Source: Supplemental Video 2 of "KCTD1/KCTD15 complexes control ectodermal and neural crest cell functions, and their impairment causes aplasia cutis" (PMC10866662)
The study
The authors examine two related transcriptional regulators, KCTD1 and KCTD15, mutated in syndromes with a congenital scalp skin defect (aplasia cutis), using mouse models, expression data and tagged proteins in cultured cells.

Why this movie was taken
It is part of the basic description of normal, non-mutant KCTD1 in cell lines. Green is KCTD1 tagged with eGFP, expressed from a transfected plasmid; blue is the DAPI nuclear stain. The two channels are merged in a single panel; a companion movie shows green alone. The caption does not name the cells; the methods describe live imaging of HaCaT human keratinocytes transfected with wild-type eGFP-KCTD1, one image every 2 h for 48 h. This is probably that recording, but the file has about 22 frames and no printed clock, so the exact timing is unsure. Scale bar 10 µm.

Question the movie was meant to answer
Where in the cell is the KCTD1-eGFP signal relative to the nucleus, and does its level or distribution change during the recording?

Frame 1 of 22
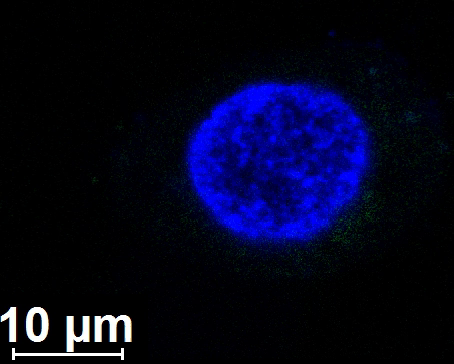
A single cultured cell, probably a HaCaT keratinocyte, has been given a plasmid encoding KCTD1-eGFP, so the reporter marks protein made from the transfected gene and not the cell's own KCTD1. KCTD1 has a BTB domain and assembles into pentamers (PMC7618933). In other work it acts as a transcriptional repressor and binds AP-2 transcription factors (PMC6642198), a role that needs access to the nucleus. Proteins of this kind are made in the cytoplasm, and their distribution reflects the balance of synthesis, nuclear import and export, retention by partners and degradation. The movie asks where that balance puts KCTD1, and whether it shifts.

At the start the cell looks to be in interphase: DAPI outlines a smooth, intact nucleus about 16 µm long and 14 µm wide, with dense chromatin at the periphery, a fine internal meshwork and no condensed chromosomes. The cell holds very little detectable KCTD1-eGFP. A faint, grainy signal lies in the cytoplasm all round the nucleus, about twice as strong in a patch on one flank. The green-only companion shows that DAPI is not hiding a bright nuclear pool: the nuclear interior carries only about a quarter of the signal in the adjoining cytoplasm. Expression may just be beginning, but a signal this weak could also include autofluorescence, or the focal plane may miss brighter regions.

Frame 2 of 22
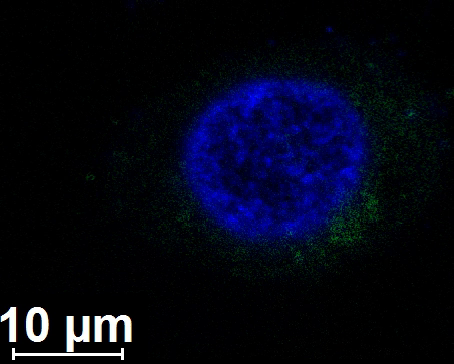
KCTD1-eGFP is now easier to detect in the cytoplasm, as a faint, grainy signal surrounding most of the nucleus and densest in the same perinuclear patch as before. Continued synthesis from the plasmid could explain this, with newly made protein building up where it is translated or held by cytoplasmic partners. The cytoplasm next to the nucleus has brightened by about 70% while the nuclear interior has barely changed, at about a fifth of that level: the gaps in the chromatin hold only scattered grains. This favours a mainly cytoplasmic protein, at least at this level of expression.

The nucleus stays in interphase, and many chromatin clumps keep their positions relative to one another. Such close preservation would be surprising after 2 h in a living cell, so the interval may be shorter, or the frames may be neighbouring focal planes. DAPI has lost nearly 40% of its signal across a nucleus of the same size, which fits bleaching better than a change of section, although a small focal shift may add to it. A single step cannot yet separate new protein from a change in imaging.

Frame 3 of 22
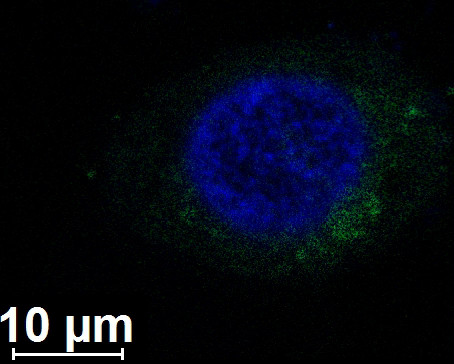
The cytoplasmic KCTD1-eGFP signal strengthens again, by about half, and now fills a broad zone around the nucleus, showing that the protein is spread through the cell body as well as concentrated in the perinuclear patch. That patch is clearer and sits against a flattened stretch of the nuclear edge. This is where a Golgi or centrosomal region often lies, but without an organelle marker the site is a guess. Retention there or local thickness of the cytoplasm could both make it brighter.

The nuclear signal, though still under a third of the cytoplasmic level, has doubled. Part of it forms an off-centre streak running from inside the nuclear outline toward the edge beside the perinuclear patch. That layout suggests cytoplasm in a groove or fold of the envelope, though a nucleolus could supply its inner end.

Chromatin clumps and even small cytoplasmic spots stay almost in place. Vesicle-like spots would rarely do so over 2 h, which strengthens the case for a short interval. DAPI looks softer, so focus has probably moved a little, but the same chromatin landmarks remain in the section. A focal shift alone therefore explains the eGFP gain less easily than continued synthesis.

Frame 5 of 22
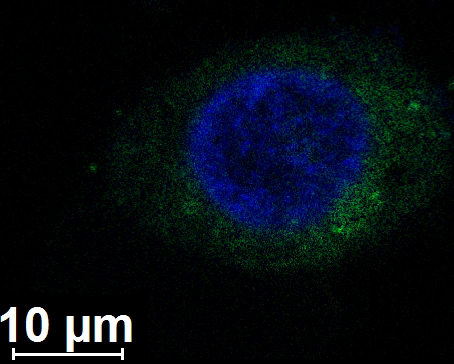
The cell now holds KCTD1-eGFP more evenly through its cytoplasm. The grainy signal has risen on every side of the nucleus and extends into the thinner flanks, so the perinuclear patch stands out less than before. A protein confined to one organelle would not fill the cell body this way. The pattern better fits a mostly soluble or widely bound pool, with the patch as a local enrichment that contains one small bright spot.

KCTD1 remains largely outside the nucleus, whose interior carries about a third of the signal just beyond its edge. The nucleus is nevertheless gaining at least as fast as the cytoplasm: its interior has nearly doubled since frame 3, while the adjoining cytoplasm rose by about two thirds. The gain is strongest in the off-centre region, where the streak has broadened into a patch that still trails toward the nuclear edge beside the perinuclear enrichment. Some import, or cytoplasm in a fold of the envelope, would fit.

DAPI dims by about a further 10%, probably through bleaching, because the chromatin landmarks and nuclear size are preserved. With nearly the same section in view, accumulation of KCTD1-eGFP is more likely than a focal shift to explain the rise, though imaging settings cannot be checked.

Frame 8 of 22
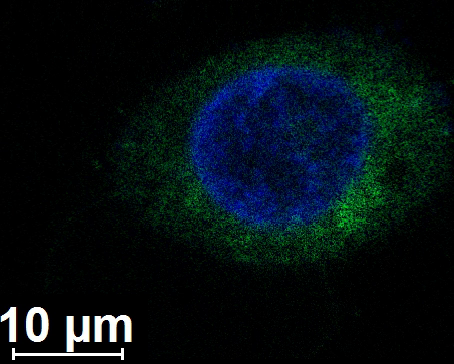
The cytoplasmic KCTD1-eGFP pool looks denser still, and the protein now forms a nearly continuous haze from the nuclear edge to a clearer cell margin. A small round gap in the haze beside the nucleus persists, probably a vacuole or other organelle that excludes KCTD1, as expected if much of the protein is in the cytosol. The perinuclear patch remains the densest site, but its small bright spot has blended into a broader enrichment, so KCTD1 need not be fixed in discrete bodies there.

The nuclear interior brightens too, by roughly 60% since frame 5 against about 50% for the cytoplasm beside it. Nuclear signal stays below half the cytoplasmic level, so the protein is mainly cytoplasmic, but the nucleus is not being bypassed. Import roughly in step with synthesis would give this, as would light from brighter cytoplasm above and below the nucleus, or green emission from DAPI altered by light. The off-centre patch persists.

The isolated spots toward the cell margin fade almost in place, so focus may have shifted slightly. The footprint, the nuclear size and the chromatin pattern hardly change, however. The cell is therefore being viewed in nearly the same section, and a rising optical section is unlikely to account for the brightening.

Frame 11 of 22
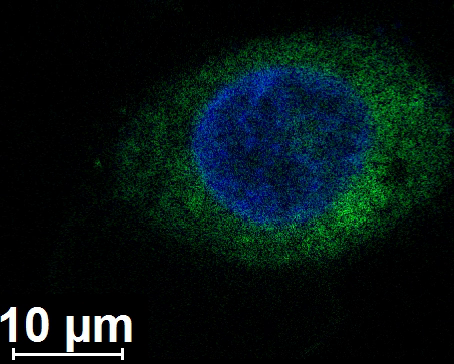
The cell's cytoplasmic KCTD1-eGFP pool keeps growing denser, gradually and on all sides of the nucleus, while its footprint hardly changes. The protein is therefore not shifting from one cytoplasmic site to another. The perinuclear patch broadens and merges with its surroundings, and the vacuole-like gap beside it stays unfilled and stands out more clearly, as expected for an organelle that excludes a mostly cytosolic protein.

The nucleus now gains faster than the cytoplasm. Its interior rises by about two thirds since frame 8, on the side away from the perinuclear patch as much as near it, while the adjoining cytoplasm rises by just under a third; the nucleus reaches about half the cytoplasmic level. The haze is not featureless: it is brighter over DAPI-dense chromatin than over the gaps. KCTD1 entering and binding chromatin would do this. So would DAPI that light has converted to a green emitter, a known artefact of imaging this dye with GFP (PMC6392149). Blur from the cytoplasm would not copy the chromatin texture.

Chromatin landmarks and one spot outside the cell body keep their places, and DAPI has stopped dimming. With the section so stable, focal shift is a poor explanation for the trend. Continued synthesis is plausible for the cytoplasm.

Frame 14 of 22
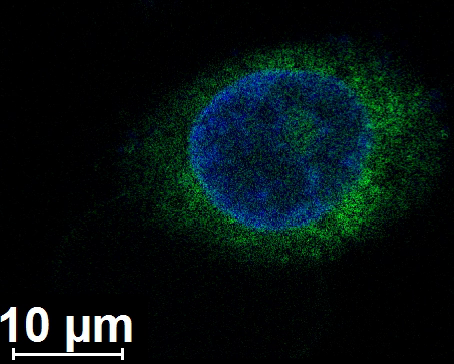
The cell's cytoplasmic KCTD1-eGFP signal falls at the outer flanks, by about 40% a few micrometres out from the nucleus, and the visible footprint shrinks by about 15%, while a dense collar, including the perinuclear patch, stays against the nucleus. Cell rounding or loss of protein could do this, but the nucleus keeps its size, its outline turns crisper, several chromatin landmarks are exchanged for others, and the vacuole-like gap and the spot outside the cell body fade. Together these better fit an optical section rising through a domed cell toward the widest part of the nucleus. The fall thus need not mean that KCTD1 is being lost.

The nuclear interior does not fall with the outer cytoplasm. It rises slightly, to about 60% of the collar, so its haze is not simply a copy of the cytoplasmic level. The eGFP is as bright over the peripheral chromatin as in the adjoining cytoplasm and drops about 1 µm further in, which a sloping envelope or signal on that chromatin could produce.

The off-centre signal gathers into a rounded patch about 3.5–4.5 µm wide, in chromatin with little DAPI, and its trail to the nuclear edge weakens. A nucleolus is possible, holding some KCTD1 or background fluorescence; a cytoplasmic invagination is another option. KCTD1 remains mainly cytoplasmic.

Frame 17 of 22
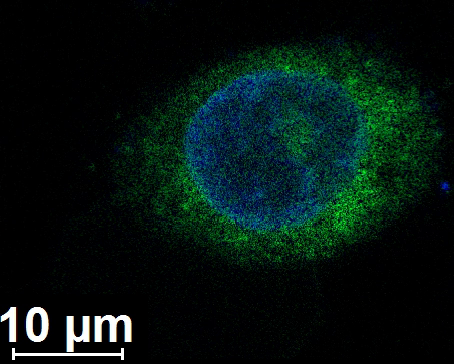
The cell's cytoplasmic KCTD1-eGFP pool builds up again, modestly on all sides of the nucleus, by about 15% in the collar. The nucleus and the cell footprint keep nearly the same size while signal returns to the thinner flanks, and the chromatin landmarks are those of frame 14. With the section stable once more, continued synthesis is plausible, though small focal shifts remain possible.

The nuclear interior gains about twice as much in proportion, nearly 30%, and reaches two thirds of the collar level. Out-of-focus light from the cytoplasm should rise only as fast as the cytoplasm, so it cannot account for all of this. The haze still follows the chromatin: DAPI-dense regions carry more eGFP than the gaps. Slow import with chromatin binding would fit, and so would conversion of DAPI to a green-emitting form as the dye is repeatedly excited and dims. Dimmer DAPI also makes the haze easier to see in the merge.

The low-DAPI patch persists and brightens but changes from rounded to slightly elongated and irregular. A nucleolus could have that outline in a slightly different section, as could a fold of the envelope. With neighbouring chromatin clumps still recognisable, the nucleus remains in interphase and KCTD1 mainly cytoplasmic.

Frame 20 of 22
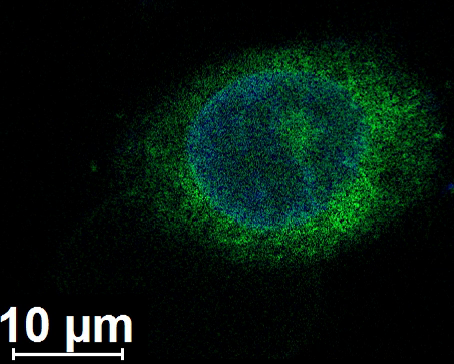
KCTD1-eGFP stays densest in the cytoplasm while its collar around the nucleus becomes modestly denser, by about 10%, including at the perinuclear patch and along the adjoining nuclear edge. The cell footprint and nuclear size barely change, so accumulation from continued synthesis remains plausible, though a small focal change could still contribute.

The nuclear interior rises more than twice as fast, by about 25%, and now carries roughly three quarters of the collar signal. It climbs gradually, and faster than the cytoplasm that would have to supply any out-of-focus light, so blur is at most part of the cause. The haze has no distinct foci but is stronger over dense chromatin. Import with chromatin binding is one explanation; photoconverted DAPI is an equally serious one, because DAPI falls by almost a fifth over the same interval.

The elongated low-DAPI patch stands out above that haze, and its brightest part now matches the dense parts of the collar. Its tapered end points toward a DAPI-rich strand running toward the nuclear edge near the perinuclear patch. That would suit an envelope fold holding cytoplasm and lined by heterochromatin. But the patch has brightened by about a third since frame 17, well ahead of the cytoplasm, which suits a nucleolus gaining its own signal better. Neither option is excluded. The intact nucleus remains in interphase.

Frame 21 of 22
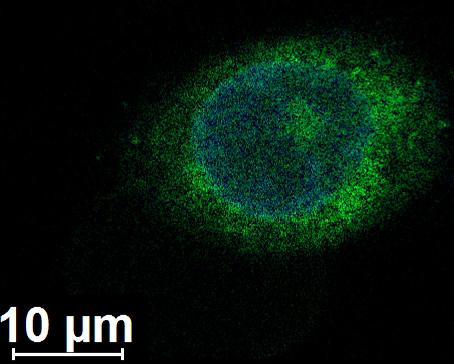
KCTD1-eGFP changes little in amount over this interval, and the cytoplasmic collar and the nucleus draw slightly closer: the collar slips by a few per cent while the nuclear interior gains a few, to about 80% of the collar level. The perinuclear patch and the collar stay dense, and no new nuclear foci form. The nucleus, cytoplasm and spots outside the cell body all shift together by about 1 µm, so this is drift of the field and not migration. A few small spots sharpen in the outer cytoplasm, more likely vesicles or aggregates entering focus than newly formed structures.

The low-DAPI patch becomes more compact, about 4.5 by 3.5 µm, and loses its clear tapered end, while the DAPI-rich strand beside it blurs. This weakens my frame 20 argument for an envelope fold and makes a nucleolus somewhat more likely, though a slightly different section through a fold could look the same.

The nuclear haze persists and still tends to be brighter over dense chromatin. DAPI drops by about a further 10%, so the haze looks clearer in the merge, and a green-emitting form of the dye could be part of it. Further import is not established.

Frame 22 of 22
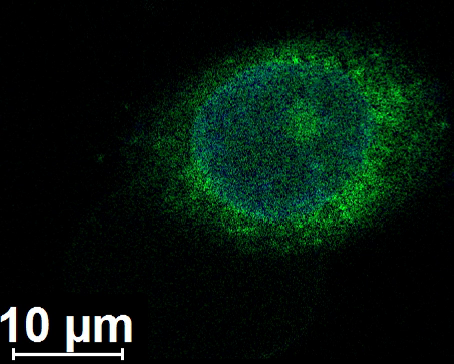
KCTD1-eGFP ends the recording still densest in the cytoplasm beside the nucleus, but the contrast with the nucleus is now small. The collar dims by a few per cent and the outer cytoplasm by about a fifth, while the nuclear interior edges up to more than 80% of the collar. Thinning at the flanks resembles the section change seen around frame 14, and the chromatin landmarks shift slightly, so focus probably contributes. Several outer-cytoplasmic spots that sharpened at frame 21 dim again, so they were probably passing through focus.

The low-DAPI patch stays compact and rounded, about 3.5–4 µm across, and is now as bright as the dense parts of the collar. This favours a nucleolus slightly more, though a fold cut across would also look round. The surrounding haze looks more even as DAPI contrast drops, still without foci. It may hold imported KCTD1, converted DAPI or both.

A very faint, round outline about 24 µm wide abuts the cell. It has been present since about frame 5 and shows no DAPI-stained nucleus in view. It could be a weakly labelled neighbour or a large membrane bleb, so it is not a sure untransfected control. Across the movie the cytoplasmic signal rises about tenfold and the nuclear interior proportionally more, without a clear emptying of the cytoplasm. Continued synthesis is plausible, but the uncertain timing prevents a rate.

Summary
KCTD1-eGFP made from the transfected plasmid accumulates where synthesis, transport, binding and degradation balance. In this single interphase cell, that is first the cytoplasm, with a growing nuclear signal. At 2 h per image, frames 1–22 would span 42 h, but no clock confirms this, and the nearly fixed chromatin and small spots argue for shorter intervals or a fixed cell.

The cell begins with barely detectable signal (frame 1). By frame 5, KCTD1-eGFP surrounds the nucleus, and by frame 11 the cytoplasm beside it is about eight times brighter than at the start, densest in a perinuclear patch. Nearly the same chromatin section stays in view throughout this rise, so focal change cannot explain most of it. Around frames 12–14 the section does shift: landmarks change, the flanks thin and the footprint shrinks. The cytoplasm then rises modestly to frame 20 and slips slightly by frame 22.

The nuclear interior rises almost throughout, and faster in proportion: from about a quarter of the adjoining cytoplasm to half at frame 11 and more than 80% at frame 22. There is no mitosis. Continued synthesis probably feeds the cytoplasmic rise, although imaging settings are unknown; the nuclear rise may be import, converted DAPI or both.

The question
The movie answers partly. KCTD1-eGFP lies mainly in the cytoplasm around the nucleus, clearly in frames 5 and 11, and stays densest there in frames 20 and 22. Its detected cytoplasmic level rises steeply from frame 1 to frame 12, then nearly levels off. The cytoplasmic distribution changes modestly, from a faint flank patch to a broad pool and then a dense perinuclear collar.

The larger redistribution is in the nucleus, which goes on brightening after the cytoplasm nearly levels off. Out-of-focus cytoplasm alone cannot explain this, but photoconverted DAPI could. One overexpressing cell without a clock or an eGFP-only control cannot give a synthesis or import rate, or establish where endogenous KCTD1 resides.

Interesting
1. The nucleus gains a diffuse eGFP haze that follows the chromatin texture as DAPI fades. KCTD1 may enter and bind chromatin, fitting its known repressor role. Alternatively, light converts DAPI to a green emitter (PMC6392149). I am confident of the rise and its chromatin pattern, but not of its cause. DAPI-free imaging, a DAPI-only cell, export inhibition and a BTB mutant that cannot oligomerise would separate these.

2. The nucleus develops a persistent eGFP patch in low-DAPI chromatin, 3.5–4 µm across by frame 22. In frames 3–5 it trails toward the nuclear edge beside the perinuclear patch, which suits an envelope fold filled with cytoplasm; later it rounds up and brightens faster than the cytoplasm, which suits a nucleolus holding KCTD1. The patch is real, its identity open. Fibrillarin and lamin markers with z-stacks would decide, with eGFP alone as a control.

3. The cell shows no mitosis, and its chromatin landmarks barely move from frame 1 to frame 12. If many hours really passed, DAPI, light exposure or overexpression may have slowed the cell; otherwise the intervals were short, or the cell was fixed, in which case synthesis could not explain the rise. The persistence is clear, the cause unknown. Time-stamped metadata and DAPI-free, eGFP-only controls would test this.

